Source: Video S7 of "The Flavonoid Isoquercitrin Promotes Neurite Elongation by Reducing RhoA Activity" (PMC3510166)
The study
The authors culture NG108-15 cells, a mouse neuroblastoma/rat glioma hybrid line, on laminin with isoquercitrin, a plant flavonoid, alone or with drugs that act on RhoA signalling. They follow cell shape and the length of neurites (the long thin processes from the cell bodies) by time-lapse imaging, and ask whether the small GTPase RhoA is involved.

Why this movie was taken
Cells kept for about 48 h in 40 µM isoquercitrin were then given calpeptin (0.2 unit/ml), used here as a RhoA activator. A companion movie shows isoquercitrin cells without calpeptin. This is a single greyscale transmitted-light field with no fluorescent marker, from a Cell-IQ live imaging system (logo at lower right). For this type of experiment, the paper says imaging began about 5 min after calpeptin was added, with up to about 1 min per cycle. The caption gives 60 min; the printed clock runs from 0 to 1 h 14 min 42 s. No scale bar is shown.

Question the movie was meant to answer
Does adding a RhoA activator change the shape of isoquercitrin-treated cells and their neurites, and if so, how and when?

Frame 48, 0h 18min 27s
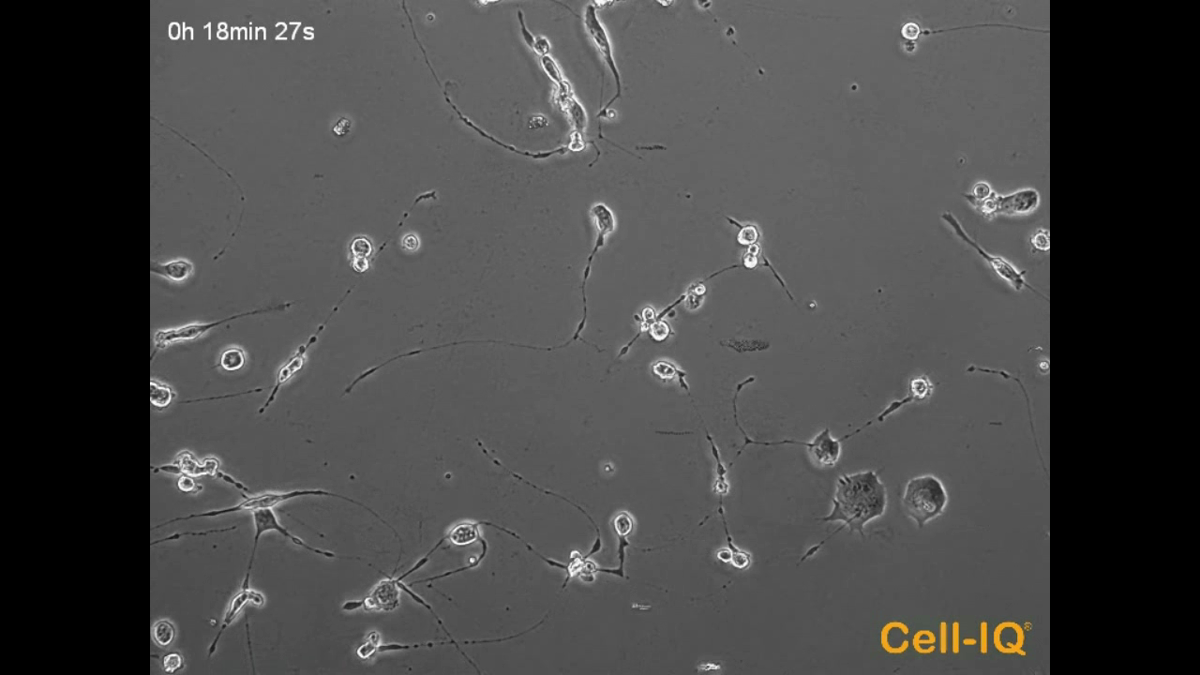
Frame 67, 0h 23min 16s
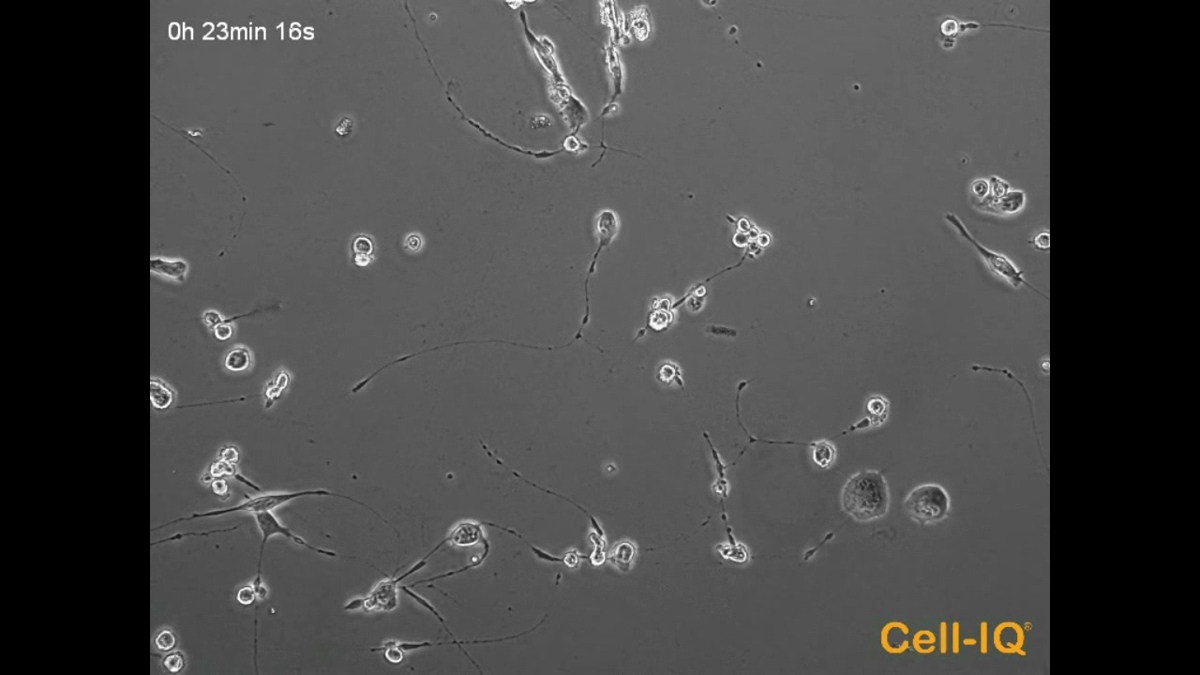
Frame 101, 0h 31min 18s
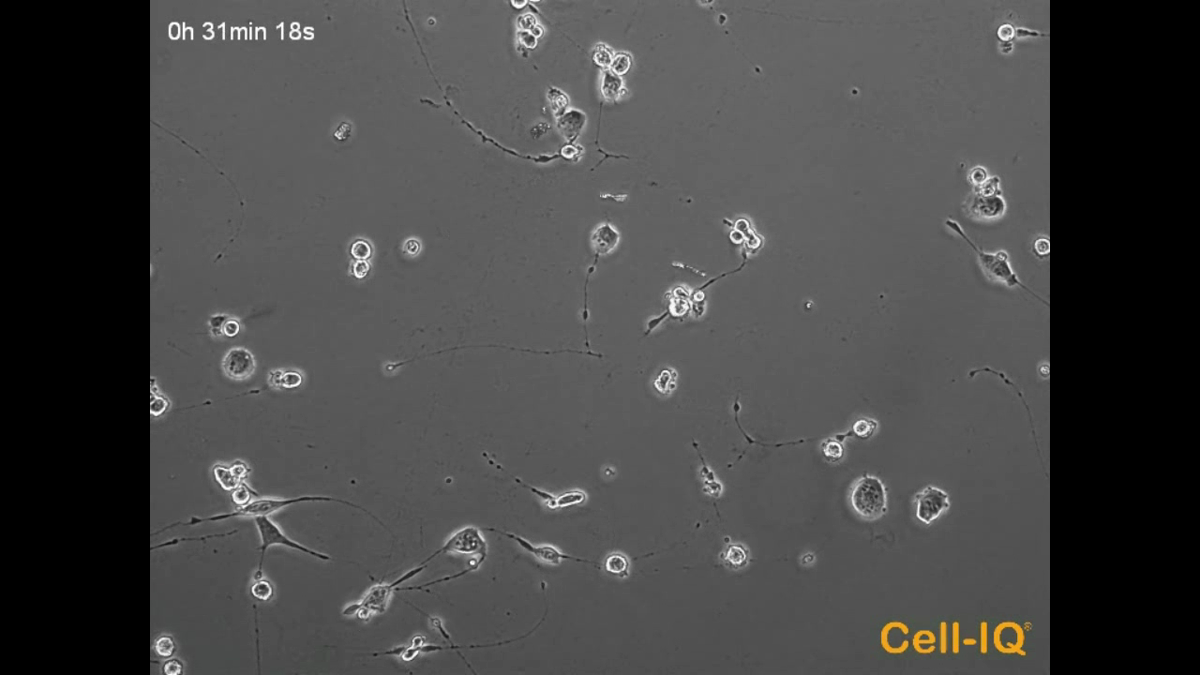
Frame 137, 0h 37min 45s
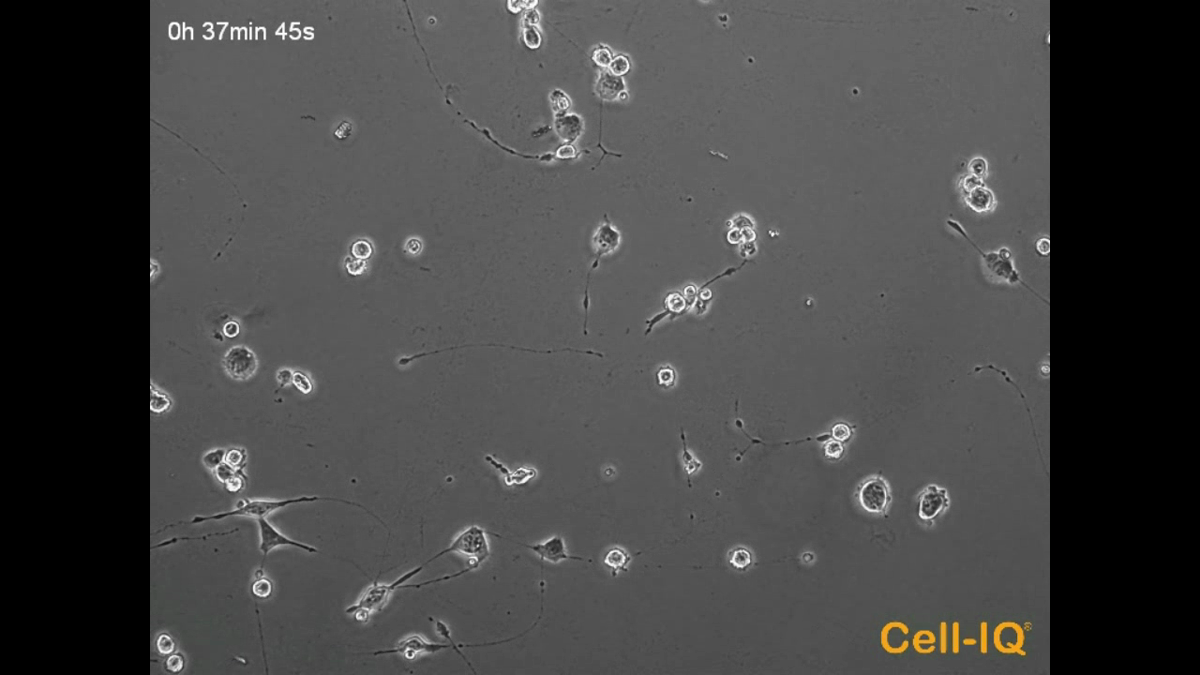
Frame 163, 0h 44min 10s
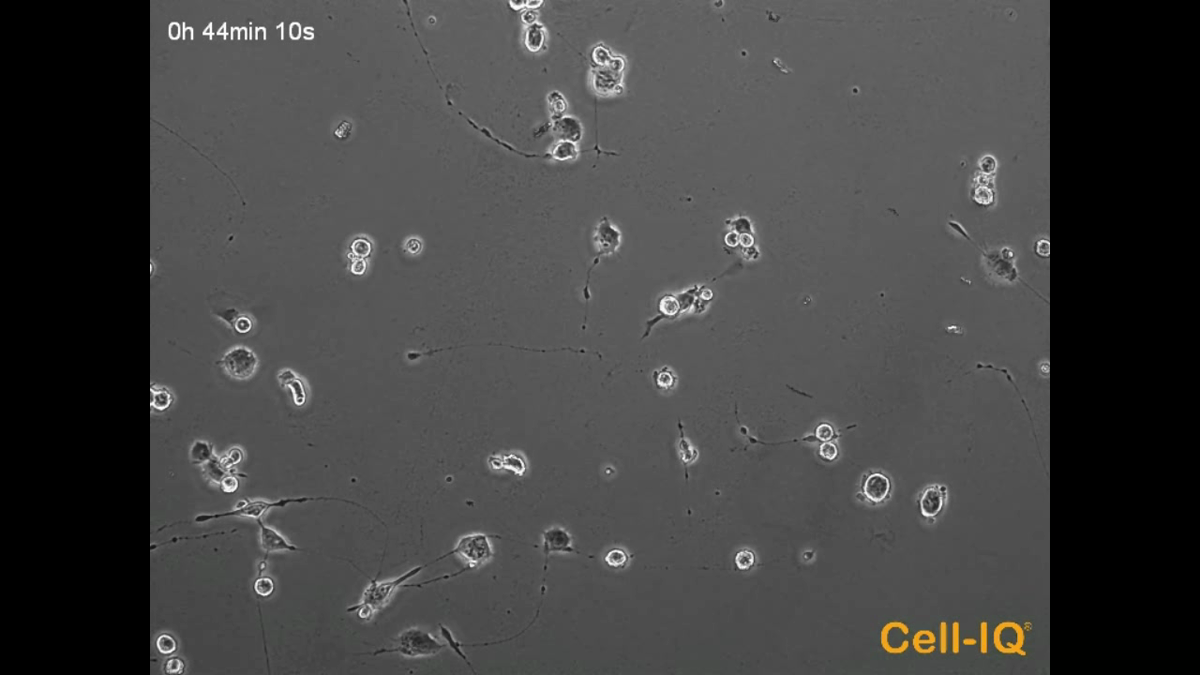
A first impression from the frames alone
A severed process with no visible soma condenses, then seems to re-spread when intact cells do. Seen: the stranded piece is an elongated dark thread to about 23 min, a small round halo-edged body by about 30 min, and still compact to about 47 min. From about 50 min it becomes dark, angular and pointed, with a faint line toward the nearby sphere, and keeps that form to the end. The notes report only the condensation. Established: enucleated cytoplasts can contract and spread. Inference: the whole contract-then-relax cycle may run locally, without nucleus or soma, and its timing may come from the drug or local signalling. This differs from ordinary degeneration, where a fragment should not regain an angular, attached outline.

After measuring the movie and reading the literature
Stranded neurite scrap flickers, does not truly re-spread
One scrap of nerve-like process, left behind when drug-treated cells rounded up, shrank to a tiny ball and later flickered between ball and spindle, but it did not spread again as nearby whole cells did, small beads moved toward it from a neighbouring cell, and one similar body changed shape in the same way without the drug.

What is not tested comes first. This is one fragment in one unlabelled movie. There is no membrane or nuclear dye, no cutting of the thread and no second calpeptin movie, so the cause of its shape changes stays open.

When calpeptin makes these cells contract, a multipolar cell loses one process. Its swelling stays on the dish beside a cell that is becoming a sphere. The link to the soma is seen until frame 66 and is gone by frame 74, about 23-25 min. The swelling rounds: its dark core falls from over 40 px to none by 31-33 min as its halo doubles. This half of the observation holds.

The other half holds only weakly. A pointed dark core returns at 54-56 min (24-40 px) and reaches 54 px at 60.5 min, but falls to 9 px by 69.6 min, rises again and ends at 10 px. The footprint grows 10-20% and the halo stays. Two of two intact neighbours, measured in the same way, grow much more and lose about two thirds of their brightness. So the measure can find re-spreading, and does not find it here. Focus explains part of the flicker (rho -0.51), though debris does not follow.

Beads move from the side of the sphere toward the body three times: clearly at 57.5-60.5 and 71.4-72.9 min, weakly at 32.6-36.5 min. The core jumps at these arrivals more than at random images (24.0 against 7.7 px, p 0.007, similar after focus correction), but I chose the arrivals after seeing the data. Rises at 48.7 and 54-56 min had no tracked bead. A line to the sphere is visible early, but between 40 and 56 min it is within noise, so an unbroken bridge is inferred.

In S6, without calpeptin, one small body on an intact neurite passes repeatedly between elongated and round, with core size going 66, 32, 56, 21, 71, 24, 53 px and the halo kept. Such changes therefore need no drug in that one body. It was not severed and its core never vanished, so it weakens the drug-timed reading but cannot exclude it.

The source paper measures neurite length only; the calpeptin Figures 5 and 6 show no fragment history. RhoA-driven neurite retraction is known; the nearest paper opened is PMC5641356. What is left is a single example of beads moving toward a detached neurite piece, ordinary in kind and without a mechanism.

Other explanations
1) Autonomous contract-relax cycle timed by calpeptin or local signalling. For: pointed core returns at 54-56 min, before the strong bead and close to the start of flattening in intact cells (56-60 min). Against: not kept, halo not lost, footprint up only 10-20%, similar changes without the drug in one S6 body. Not excluded; about 12%.
2) Focus or phase-contrast change alone. For: rho -0.51 with focus; core 41 to 10 px between frames 287 and 291. Against: debris and a nearby round cell keep their form; bead association survives focus regression. About 15%.
3) Drifting debris or another object. Against: tracked within a few px from frame 24 to 291 and joined to the parent process until frame 66. About 3%.
4) Small nucleated cell. Against: arises as a process swelling and its footprint is about 9-18% of the late footprints of neighbours. No nuclear dye, so not excluded; about 5%.

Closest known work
NEAREST OPENED: PMC5641356 (keyword passages): S1P retracts neurites through RhoA/ROCK. Same: RhoA-driven retraction. Differs: no severed piece followed in the passages read.
PMC3510166 (source, opened): same movie, neurite length only.
PMC7563147 (keyword passages): review; myosin II drives neurite retraction and retraction bulbs. Differs: no isolated fragment cycle in the passages read.
PMC12341899 (keyword passages): enucleated amoebae keep migrating. Same: movement without nucleus. Differs: another cell type, no contract-relax cycle.
Abstracts only: PMC9950420 (retraction fibres swell into beads under tension), PMC6341166 (thin bridges between neuronal cells), PMC9856751 (neurites torn by force).
From memory, untested: isolated growth cones stay motile.
LEFT AS NEW: one unlabelled example of beads moving toward a detached neurite piece; no mechanism.

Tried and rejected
Largest-dark-object tracking lost the body while bright; replaced by footprint and registered core measures. Core window that could include the bead: repeated with it excluded, 52 instead of 54 and 25 instead of 29 px, same result. Other soma-free pieces: five other boxes showed beads, shortening or thickening and no clear re-spread, by eye only. Persistent line by column minimum: within noise from 40 to 56 min. Stage drift of 1-5 px cannot make registered bead runs of 9-20 px. Eight searches gave no direct match. My earlier wording that S6 was decisive, and that the line persisted throughout, was too strong and is withdrawn.

